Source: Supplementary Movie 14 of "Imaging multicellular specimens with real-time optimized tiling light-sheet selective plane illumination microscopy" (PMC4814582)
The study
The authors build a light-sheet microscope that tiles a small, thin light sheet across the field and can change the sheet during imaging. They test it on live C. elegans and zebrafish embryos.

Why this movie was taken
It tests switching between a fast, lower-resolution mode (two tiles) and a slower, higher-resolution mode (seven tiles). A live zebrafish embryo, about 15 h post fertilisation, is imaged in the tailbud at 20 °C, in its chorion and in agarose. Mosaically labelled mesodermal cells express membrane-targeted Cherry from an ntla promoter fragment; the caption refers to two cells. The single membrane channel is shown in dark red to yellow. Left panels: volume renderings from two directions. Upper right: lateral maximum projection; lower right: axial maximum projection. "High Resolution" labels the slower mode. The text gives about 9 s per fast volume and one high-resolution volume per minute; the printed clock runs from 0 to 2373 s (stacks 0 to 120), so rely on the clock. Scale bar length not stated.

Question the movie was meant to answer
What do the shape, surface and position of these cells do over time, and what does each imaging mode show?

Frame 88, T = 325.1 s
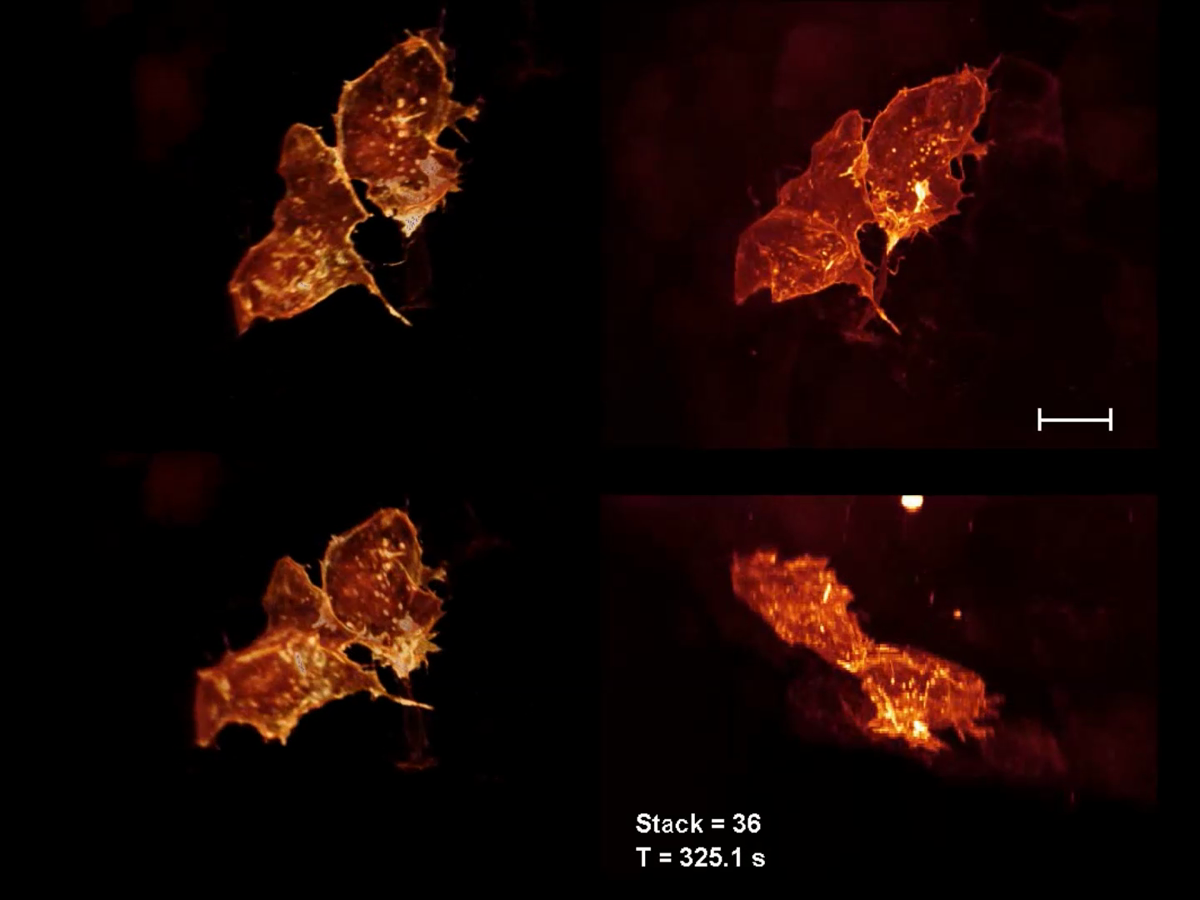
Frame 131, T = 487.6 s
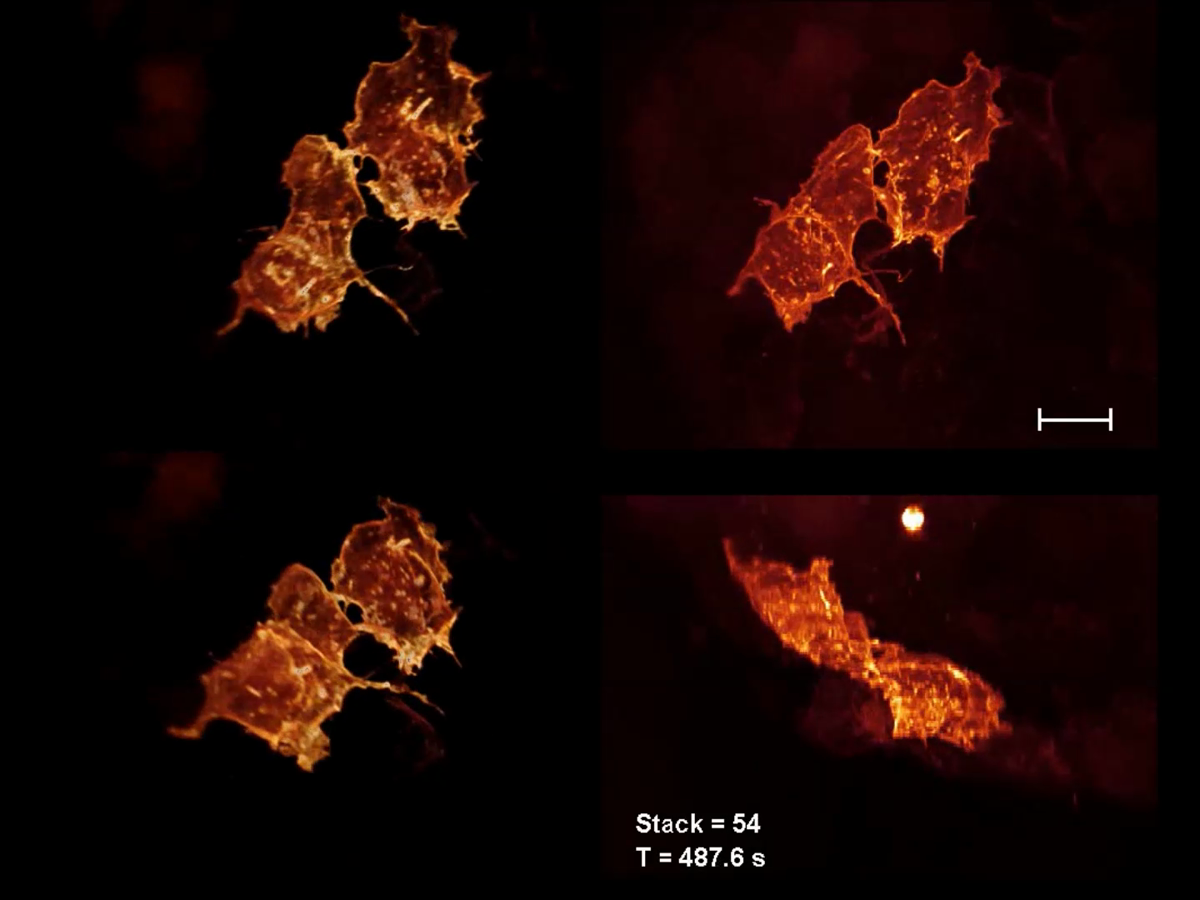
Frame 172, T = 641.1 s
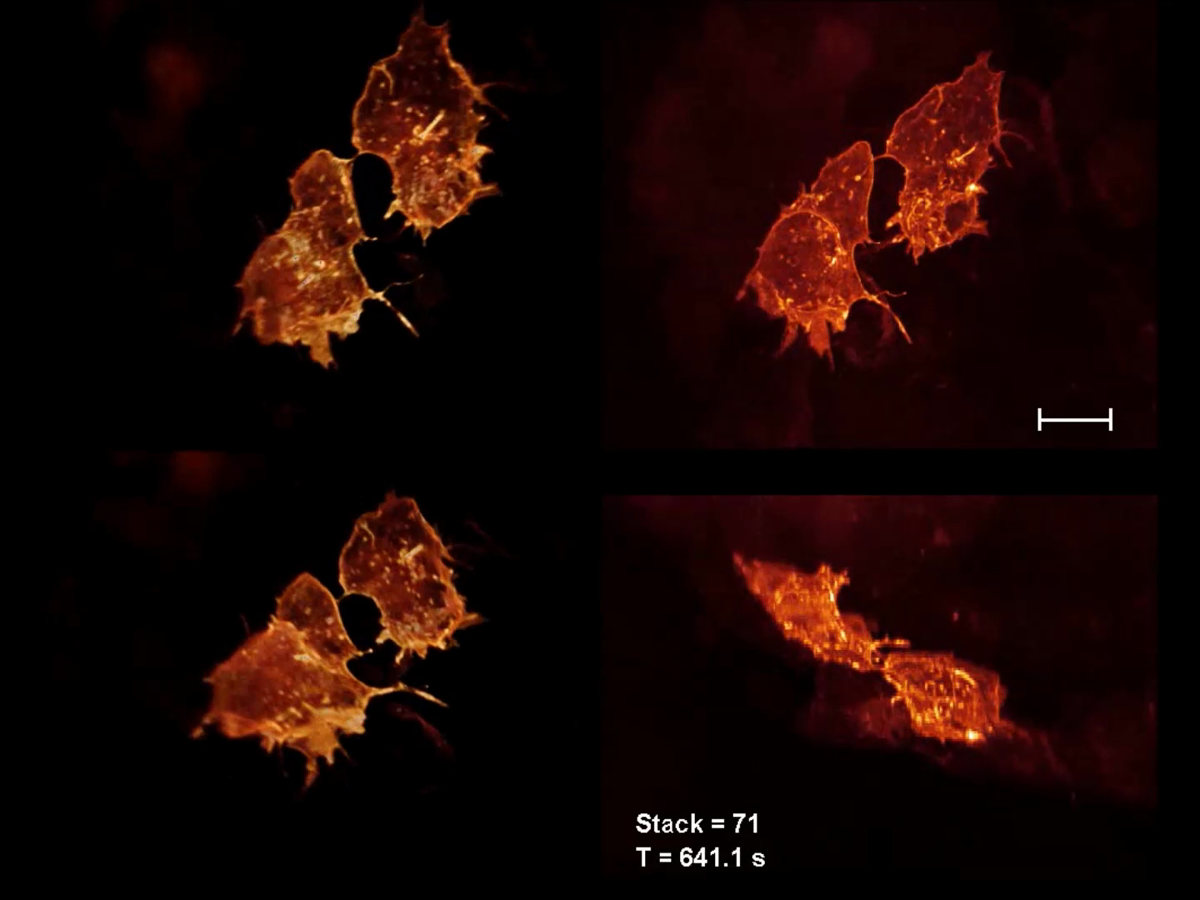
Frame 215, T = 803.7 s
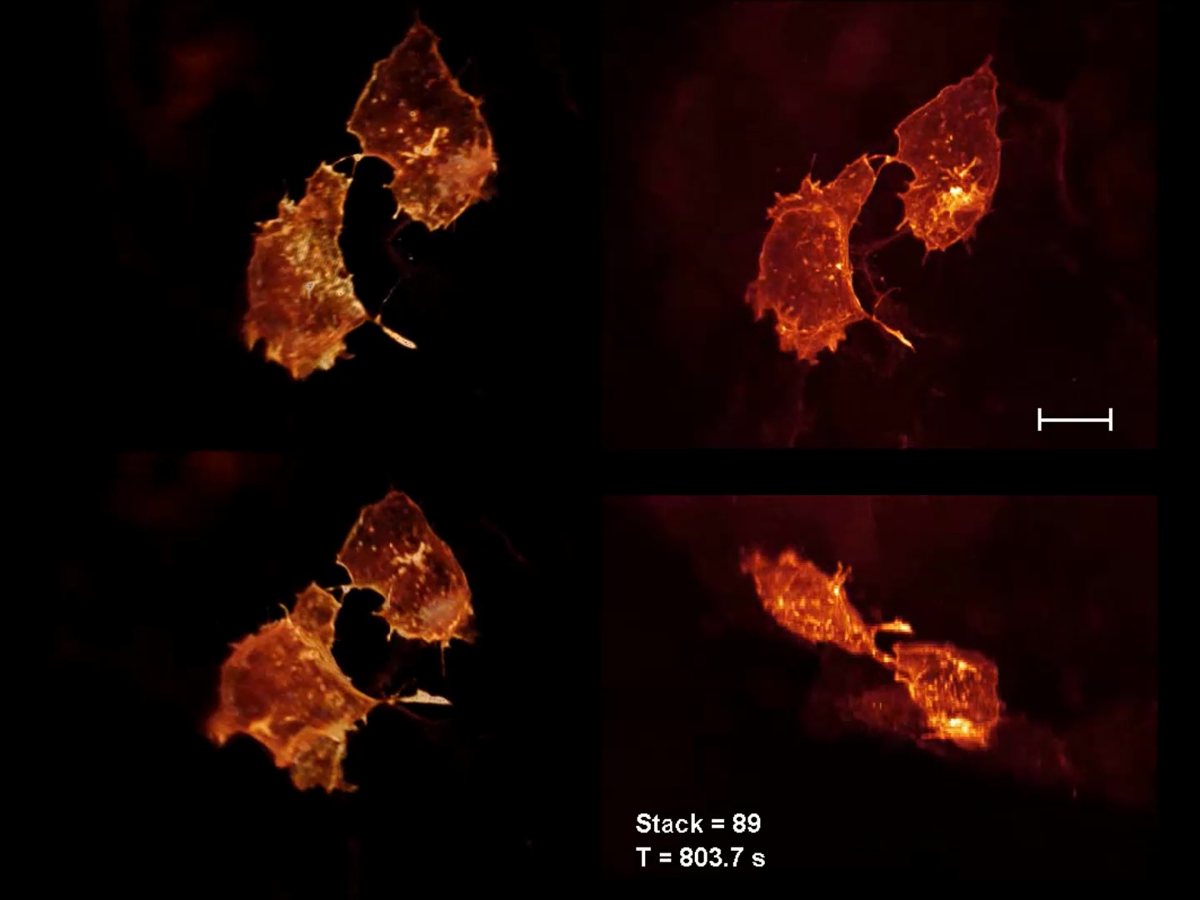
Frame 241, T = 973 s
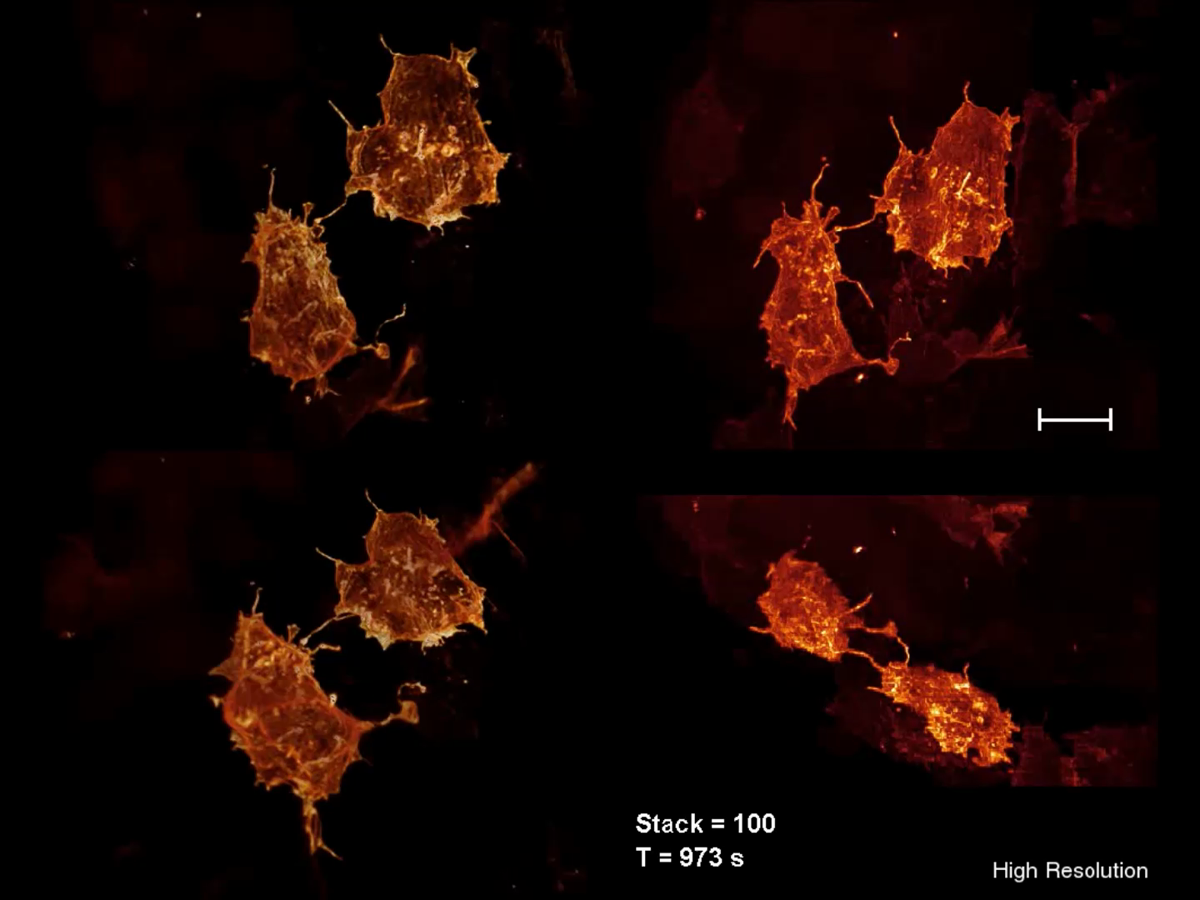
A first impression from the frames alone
One contact is lost slowly in steps and rebuilt much faster. Frames show the seam opening from about 253 s, losing strands one by one, reduced to a thread by 973-1183 s, and broken or unresolved at 1253 s. A single thread at 1393 s becomes several bridges at 1533 s, a folded seam at 1603 s and a broad overlap by 1813 s. Loss takes roughly 15 min, but the return from one thread to a seam takes about 3.5 min. Inference: the cells may stay primed to re-adhere, with retained adhesion receptors, a surviving sub-resolution tether or filopodia that find the same partner. This would let tailbud cells loosen and rearrange without losing neighbours. It is one pair, and the sampling interval differs between the two halves.

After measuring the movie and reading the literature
Two embryo cells part and touch again
In one pair of zebrafish tailbud cells, the cells pulled apart until at most a thin thread joined them, came back together and then began to part again, but the rejoining was not faster than the separation when most matching steps were timed.

What cannot be tested here comes first: there is one pair, with one separation and one return; adhesion proteins are not labelled; raw volumes are not available. Anything about priming or selective re-adhesion is therefore untested.

Two brightly labelled mesodermal cells in a zebrafish tailbud begin side by side, separate until only a thread can be seen, and later overlap again. That sequence is real. It appears in the lateral projection, the axial projection and, for the separation and return, a rendering. The seam is lost within the fast mode and regained within the slow mode, so the change of mode did not create either event.

The claim of a slow loss and a much faster return does not survive measurement. The border between the cells is 13-18 um long for six minutes, 10 um at 457 s and 1.4 um at 548 s. Most of the seam goes in about two minutes. What lasts is the next stage, a thin connection, for over ten minutes. On return the border grows from 0.6 um at 1463 s to 12.0 um at 1743 s. The first reader timed loss from first notch to last thread, but regain from thread to partial seam. With equal endpoints, regain was faster in 9 of 40 threshold and endpoint settings, and in 6 of 40 when loss was resampled every 70 s; it was never four times faster. These settings reuse the same event.

Some measurements lean the other way. Between 5 and 1 um, regain is the quicker. The cell bodies close about 1.8 times faster than they open. The axial neck is 2-3 um wide during the fast-mode thread stage, more than one thread.

The renewed contact then shrinks, to 4.1 um laterally and 2.1 um axially at 2373 s. This pair is better called fluctuating than re-bonded.

Could a thread have linked the partners throughout? Between 1043 and 1393 s a strand is above a blocked-path control in 5 of 6 stacks, only weakly at 1323 s, and equals it at 1253 s. Continuity is undecided.

The only independent pair, in Movie 16, does not separate, though a hole opens at the edge of its contact. Figure 5 of the paper shows our pair already parted; the text discusses protrusions, not contact turnover. Detachment and re-attachment cycles are documented in frog embryos, and fluid neighbour exchange in the zebrafish tailbud. The best reading, an inference from one pair, is ordinary contact turnover between moving mesenchymal cells, with a rate contrast made by unequal endpoints.

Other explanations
(a) Primed re-adhesion through retained receptors: predicts faster spreading at equal endpoints; found in 9 of 40 settings only, and no receptor is labelled. About 7%.
(b) A surviving tether pulls the cells back: for, a strand is above control in 5 of 6 stacks at 1043-1393 s and close-ups show a faint strand; against, it equals control at 1253 s and looks curved in several stacks; tension not measured. About 10% as cause of return.
(c) Mode switch or projection artefact: the switch falls between about 890 and 973 s; seam loss lies wholly before it and regain wholly after it, and both projections agree. Under 5% for the events; it does limit rate comparison, tested by 70 s resampling.
(d) Broad contact persisting at another depth: axial neck 0-1.1 um at 973-1463 s and the second rendering shows separate bodies. Under 3%.
(e) Cytokinetic bridge between sisters: no division is seen, early contact is a broad seam. About 5%, not tested.

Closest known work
Nearest: PMC3046958 (opened): at a Xenopus mesoderm-ectoderm boundary, cells frequently detach and then re-establish contact. Same: cycles of loss and regain. Differs: frog explants, tissue boundary, tested ephrin mechanism.
PMC2231375 (opened): zebrafish tailbud N-cadherin; states that contacts must be constantly broken and re-established, without a single-pair time course in the passages read.
PMC12633790 (opened): zebrafish progenitor zone is fluid with frequent neighbour exchange; population level.
PMC5010735 (opened): transient contacts of zebrafish gastrula mesendoderm cells; earlier stage.
PMC3102083 (opened): long membrane bridges in zebrafish epiblast, mostly after division; not observed in hypoblast.
Left as new: strand-by-strand view of one tailbud pair parting and rejoining, n = 1.

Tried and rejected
Minimum-cut contact measure crashed. Watershed on mean brightness undercounted contact in dim late stacks and mis-segmented cells; replaced by red channel and thresholds relative to cell brightness. Blocked-path controls before about 850 s are uninformative (block too small) and were not used. Widths in the broad-contact stages are noisy, with hand-placed seeds. Searches for contact lifetime and tether-guided rejoining gave no direct match.

